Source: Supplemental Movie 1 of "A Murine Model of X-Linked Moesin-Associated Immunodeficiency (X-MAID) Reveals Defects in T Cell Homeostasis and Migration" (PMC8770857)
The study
The authors made mice carrying the patient mutation R171W in moesin, a protein that links the cortical actin cytoskeleton to the plasma membrane, and examine their immune cells, including how their thymocytes behave in migration assays.

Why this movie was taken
It is the wild-type control for a random-migration assay; a companion movie shows X-MAID cells. CD4 single-positive thymocytes from wild-type male mice were settled on glass coated with ICAM-1, a ligand of the integrin LFA-1, with no chemokine added. Single panel, live DIC (transmitted light, grey, no fluorescent marker), 10× objective, one image every 30 s for 10 min (21 frames). Coloured lines are tracks of individual cells drawn with the ImageJ manual tracking plugin; they are not a stain, and each colour is only a label. Not every cell is tracked. No scale bar or clock is printed.

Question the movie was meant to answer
Do wild-type CD4 single-positive thymocytes move on ICAM-1 over 10 min, and if so how many, how far, along what paths and with what cell shape?

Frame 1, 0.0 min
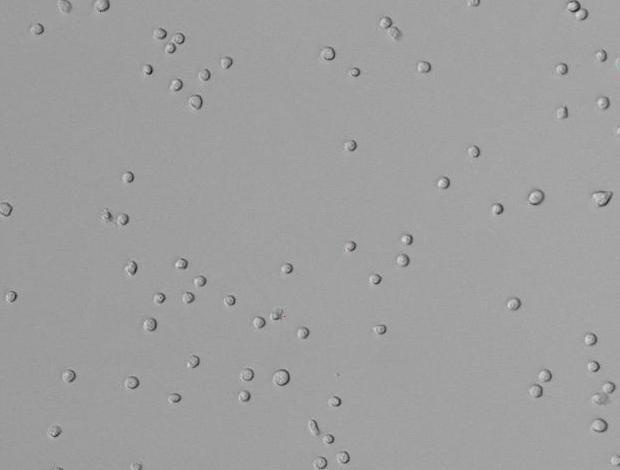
These are CD4 single-positive thymocytes, T cells that have passed selection and that, in the thymus, crawl through the medulla before leaving for the blood. Their migration depends on a polarised cortex: in motile T cells generally, actin polymerisation pushes out the front, LFA-1 grips ICAM-1, and myosin II squeezes the rear forward. Moesin, when phosphorylated, ties cortical actin to the membrane. It helps keep resting lymphocytes round and stiff, and in polarised cells it concentrates in the uropod at the back. The wild-type cells here have normal moesin, and ICAM-1 provides grip but no chemokine gradient gives direction, so the assay asks whether they break symmetry and crawl by themselves.

At the start, most cells are compact and nearly round, with no clear leading edge or uropod, as expected of cells that have settled but not visibly polarised. A few already depart from this: one cell near the right edge is drawn to a point, one near the bottom is elongated, and several have angular outlines, suggesting cortical remodelling is under way in a minority. The few distinctly larger cells may be activated or cycling, but size alone cannot say. One still image cannot show whether a round cell is firmly attached or an elongated one is moving.

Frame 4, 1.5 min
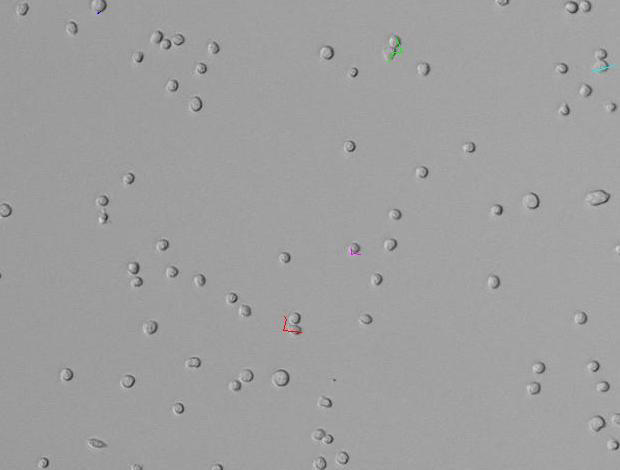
A minority of thymocytes now crawl without chemokine, so ICAM-1 seems to give enough grip for self-started polarity. The clearest, at lower left, stretches out and advances steadily, about three cell diameters in 1.5 min. The tracked cell near the centre starts spread and ragged, then makes a sharp L-shaped turn, as if its actin front were rebuilt on another side; one entering from the right edge moves inward. These differing headings fit random migration.

Not all displacement is crawling. Many round cells across the field shift one to two diameters in roughly the same direction while firm neighbours stay put. That shared heading suggests medium flow carrying loosely held cells, so only elongated or counter-moving cells are secure crawlers.

Shape alone was a poor predictor: the elongated cell near the bottom rounds up after a short shift, and the large pointed cell lengthens almost in place. Probably protrusion there is not coupled to traction.

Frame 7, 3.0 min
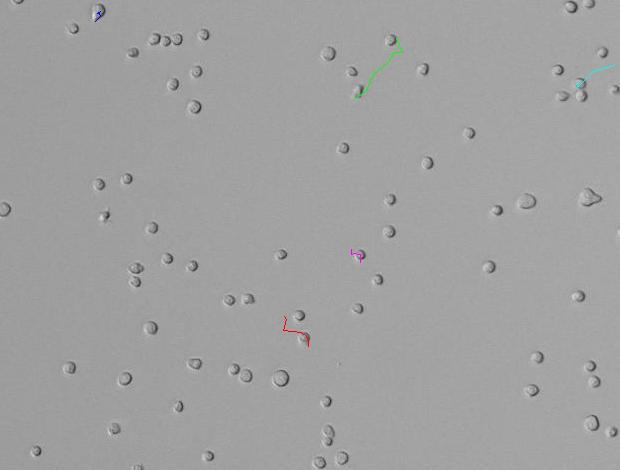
Crawling is intermittent: individual thymocytes gain and lose polarity on uniform ICAM-1. The best evidence for active migration is now the tracked cell near the top centre. It separates from its round neighbour and covers three to four cell diameters on a nearly straight path, against the main drift of the loose round cells, so its own actin flow and LFA-1 traction probably drive it.

Other cells cannot hold that state. The cell from the right edge makes one fast step, then rounds up and almost stops beside another cell; contact may matter, or its front may simply have collapsed. The lower-left crawler also shortens and veers, and its later movement partly follows the drift, so it may have lost grip. The L-shaped tracker stays irregular, turns again and gains only about a diameter.

The large pointed cell broadens opposite its narrow end but shifts little, again showing remodelling without much net travel. Most cells remain round.

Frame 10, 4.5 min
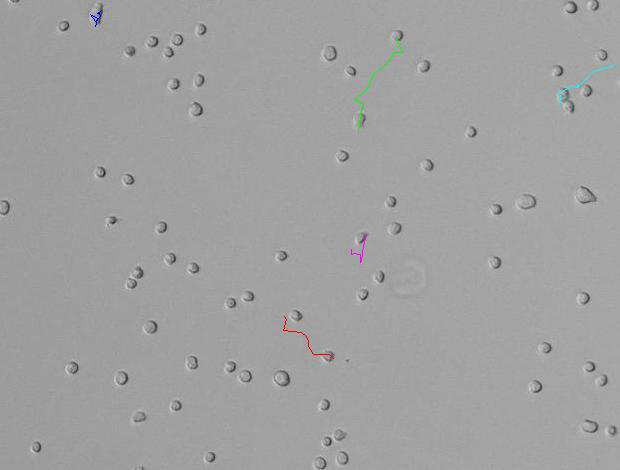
Pauses in these thymocytes prove reversible: cells that had stalled repolarise and crawl again on uniform ICAM-1. The tracked cell from the right edge leaves the neighbour it had stopped beside, lengthens and moves nearly two diameters to meet another, so contact did not hold it permanently. The top-centre crawler barely advances for a minute while it changes heading, then stretches and covers more than a diameter in 30 s, probably because a new actin front must engage LFA-1 before traction resumes.

The tracked cell just below centre elongates, swings sideways, then compacts after two to three diameters; the one nearer the centre reverses. The untracked lower-left crawler, which had seemed to lose its grip, also spreads again and travels about two diameters, so the tracks understate motility.

The tracked upper-left cell and the two large cells at right reshape with little travel. The shared drift of loose round cells nearly stops: only about 3 of 66 cells followed shift more than a diameter, against roughly 20 in each earlier interval. Either the flow has eased or LFA-1 has tightened its hold, and shape alone cannot say which; either way, the crawling seen now owes little to flow.

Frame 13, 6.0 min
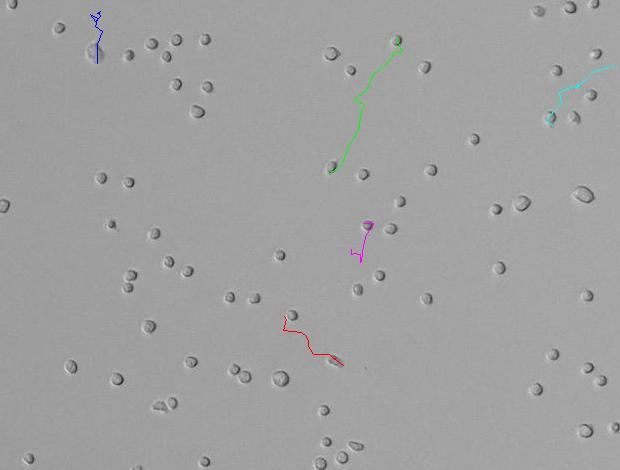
Polarity now lasts long enough in some thymocytes to give persistent crawling: the top-centre cell covers about four diameters in three similar steps, gently curving. An untracked neighbour flattens, elongates and crosses ahead of it on a different heading, then rounds up, so flow cannot explain both paths. Probably actin protrusion, LFA-1 grip and rear contraction stay coupled in the first cell and uncouple in the second.

The upper-left cell, which I described as reshaping with little travel, now advances about three of the usual small-cell diameters, over half of it in the last 30 s, and ends broadly spread. Shape change without travel can therefore precede migration. Conversely, the cell just below centre elongates, shortens and elongates again with little gain, and the one near the centre stalls after one step.

Untracked cells at lower left and near the bottom also stretch and travel. A floating cell settles right of centre and stays round, so cells have had unequal time on ICAM-1.

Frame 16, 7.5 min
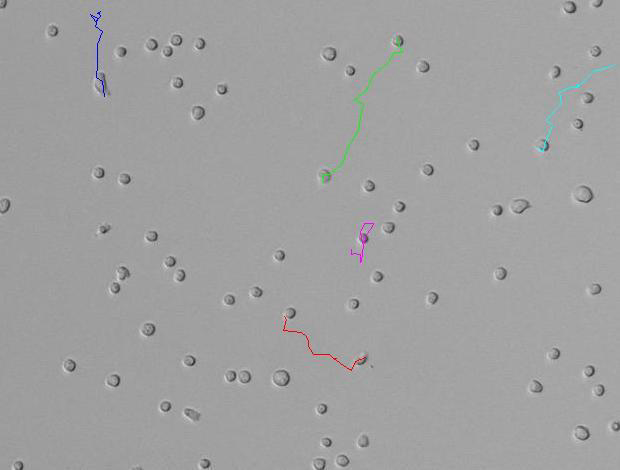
Front-building, grip and rear retraction now appear to run on a different schedule in each thymocyte, so fast and slow cells trade places. The top-centre crawler, the best mover before, gains only about one diameter and becomes compact. Meanwhile, the upper-left cell keeps its heading for two to three small-cell diameters, its broad body narrowing into a ragged, drawn-out shape, probably as its rear retracts.

The cell from the right edge stretches and leaves its neighbour, covers most of its roughly two diameters in the first minute, then rounds up and nearly stops. Loss of polarity again accompanies loss of speed. The cell just below centre, which had made little headway, advances two diameters and turns sharply, as if a new front replaced the old one.

The cell near the centre doubles back about a diameter while round, so passive movement remains possible. The untracked lower-left crawler slips past a round neighbour and travels on, spread and ragged; a swap of shapes cannot be strictly excluded, but the step is close to its fastest earlier ones. The large pointed cell, its point already blunted to an oval, rounds up almost in place, while the other large cell beside it grows a small point, so protrusion in these two cells again brings little travel.

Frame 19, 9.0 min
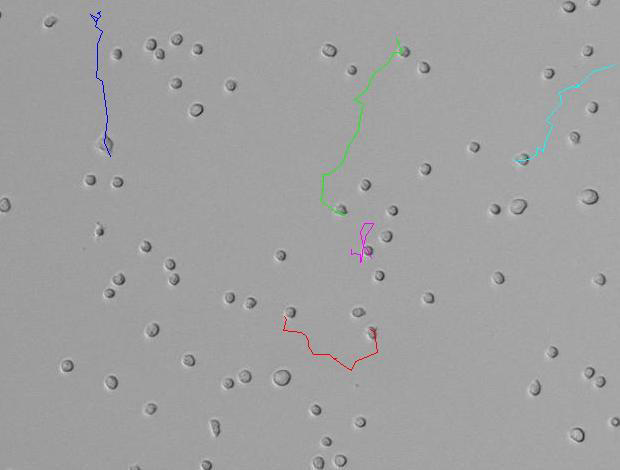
The upper-left thymocyte now crawls persistently, whereas the other crawlers still alternate between runs, turns and stalls. It advances nearly five small-cell diameters in three nearly equal steps on an almost unchanged heading, staying spread and tapered. Protrusion, LFA-1 grip and rear release are therefore probably in balance.

The top-centre crawler regains speed, then turns sharply toward the centre: it rounds, stretches along the new heading and compacts as it slows, as if a new front replaced the old one. The cell just below centre also turns, gains about two diameters and stalls. The cell from the right edge repolarises after its pause and speeds up. The untracked crawler that began at lower left, now near the bottom, shortens, re-elongates on a different axis and travels about two diameters, while the round neighbour it had passed shifts the opposite way.

The large cell that was pointed at the start stays rounded, and the one beside it withdraws the small point it had just grown, so these protrusions were reversible without producing travel. The cell near the centre creeps only a diameter while round, so passive movement remains possible.

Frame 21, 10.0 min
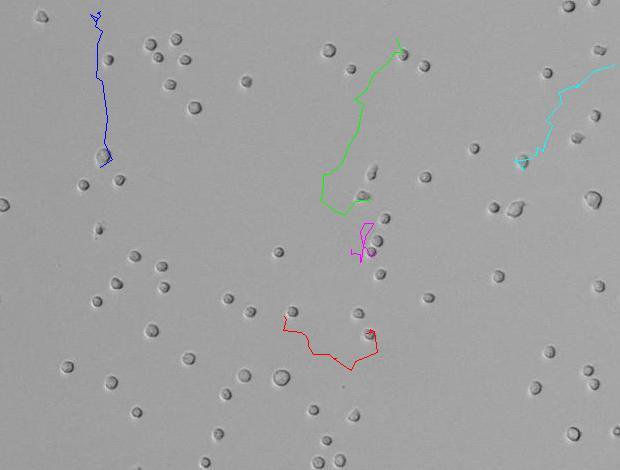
The longest unbroken run ends as the upper-left thymocyte slows: it gains only about a diameter, swings to a new heading and changes from tapered to a broad oval, probably because its old front has collapsed, so even persistent polarity here is temporary. The top-centre crawler does the reverse. It starts slowly, bends its path again, then stretches and covers over a diameter in the last 30 s, while an untracked neighbour elongates and moves off on another heading. The right-edge cell and the one just below centre stall, and large cells at right push out new bulges with little travel.

Small round cells in the left half again drift together, on a different heading from the first minutes, yet one cell elongates and moves against them, so it is probably crawling.

Over 10 min, the three farthest tracked cells end about 11 to 13 small-cell diameters from their starts; the one below centre nets seven to eight along a winding path, and the central one about two. An untracked cell, the lower-left crawler, also nets about 13 if it is the same cell throughout, so the longest journeys are not all among the tracks. Wild-type motility is therefore intermittent and uneven; because tracking is selective, the motile fraction remains uncertain.

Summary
Wild-type CD4 single-positive thymocytes have the parts needed to crawl: in motile T cells generally, actin pushes the front, LFA-1 grips ICAM-1, myosin II retracts the rear, and moesin links cortex to membrane. None of these molecules is labelled here. At 0 min most cells were round and only a few were angular or elongated. By 1.5–3 min a minority crawled, the top-centre cell moving against drifting round cells. By 4.5 min that drift had nearly stopped and stalled cells had repolarised, so pauses were reversible. The top-centre cell, after a pause near 3.5 min, ran steadily to 6 min, stalled by 7.5 min, then turned toward the centre and was still moving at 10 min. The upper-left cell reshaped nearly in place until about 5 min, ran until 9 min, then rounded and veered. Of 58 cells that could be followed throughout, most of them round, about 24 ended within one diameter of their start, so ICAM-1 contact was not enough to make every cell move. Each cell probably assembles and loses its front on its own schedule.

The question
Partly answered. Some wild-type cells clearly move without chemokine: the 3.0, 6.0, 7.5 and 10.0 min frames show tracks lengthening while neighbours stay put. Three tracked cells end about 11–13 small-cell diameters from their starts, one between seven and eight and one under two; the last may be partly passive. Paths combine straight runs, sharp turns and reversals. Crawlers alternate between elongated, spread and rounded shapes, without a clearly resolved uropod. At least five untracked cells also elongate and travel, one of them, from lower left, about 13 diameters, giving a minimum of about nine among some 70–90 visible as more settle or enter. The true fraction stays uncertain because tracking is selective and loose cells drift. Without a scale, micrometres cannot be given, and moesin's role needs the companion movie; elsewhere, T cells lacking ezrin and most of their moesin still bound ICAM-1 and formed uropods on it (PMC3585410).

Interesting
First, the two large cells at right extend and withdraw points and bulges while moving no more than about two small-cell diameters, and the largest cell, in the lower part of the field, stays round and fixed. They could be activated or cycling cells whose protrusions do not engage LFA-1. The behaviour is clear, the identity a guess; CD69 or cell-cycle labelling with interference reflection imaging of contacts would test it.

Second, some crawlers compact before sharp turns, notably the top-centre cell between 7.5 and 9 min. The old front may collapse before a new one forms, rather than the cell steering. I am moderately sure; LifeAct imaging at shorter intervals, with a moesin reporter marking the rear, would show the order.

Third, the three farthest tracked cells all end displaced toward the same side of the field, but the equally far untracked crawler ends almost at right angles to them. Simple carriage by flow is unlikely, because the top-centre cell first moved against the loose cells and kept its heading when their drift later reversed. Flow could still guide crawling: T cells on ICAM-1 crawl at random without flow and upstream under it (PMC10651737). Confidence is low with four cells; tracking every cell, and repeating with the chamber rotated or under controlled flow, would distinguish these.

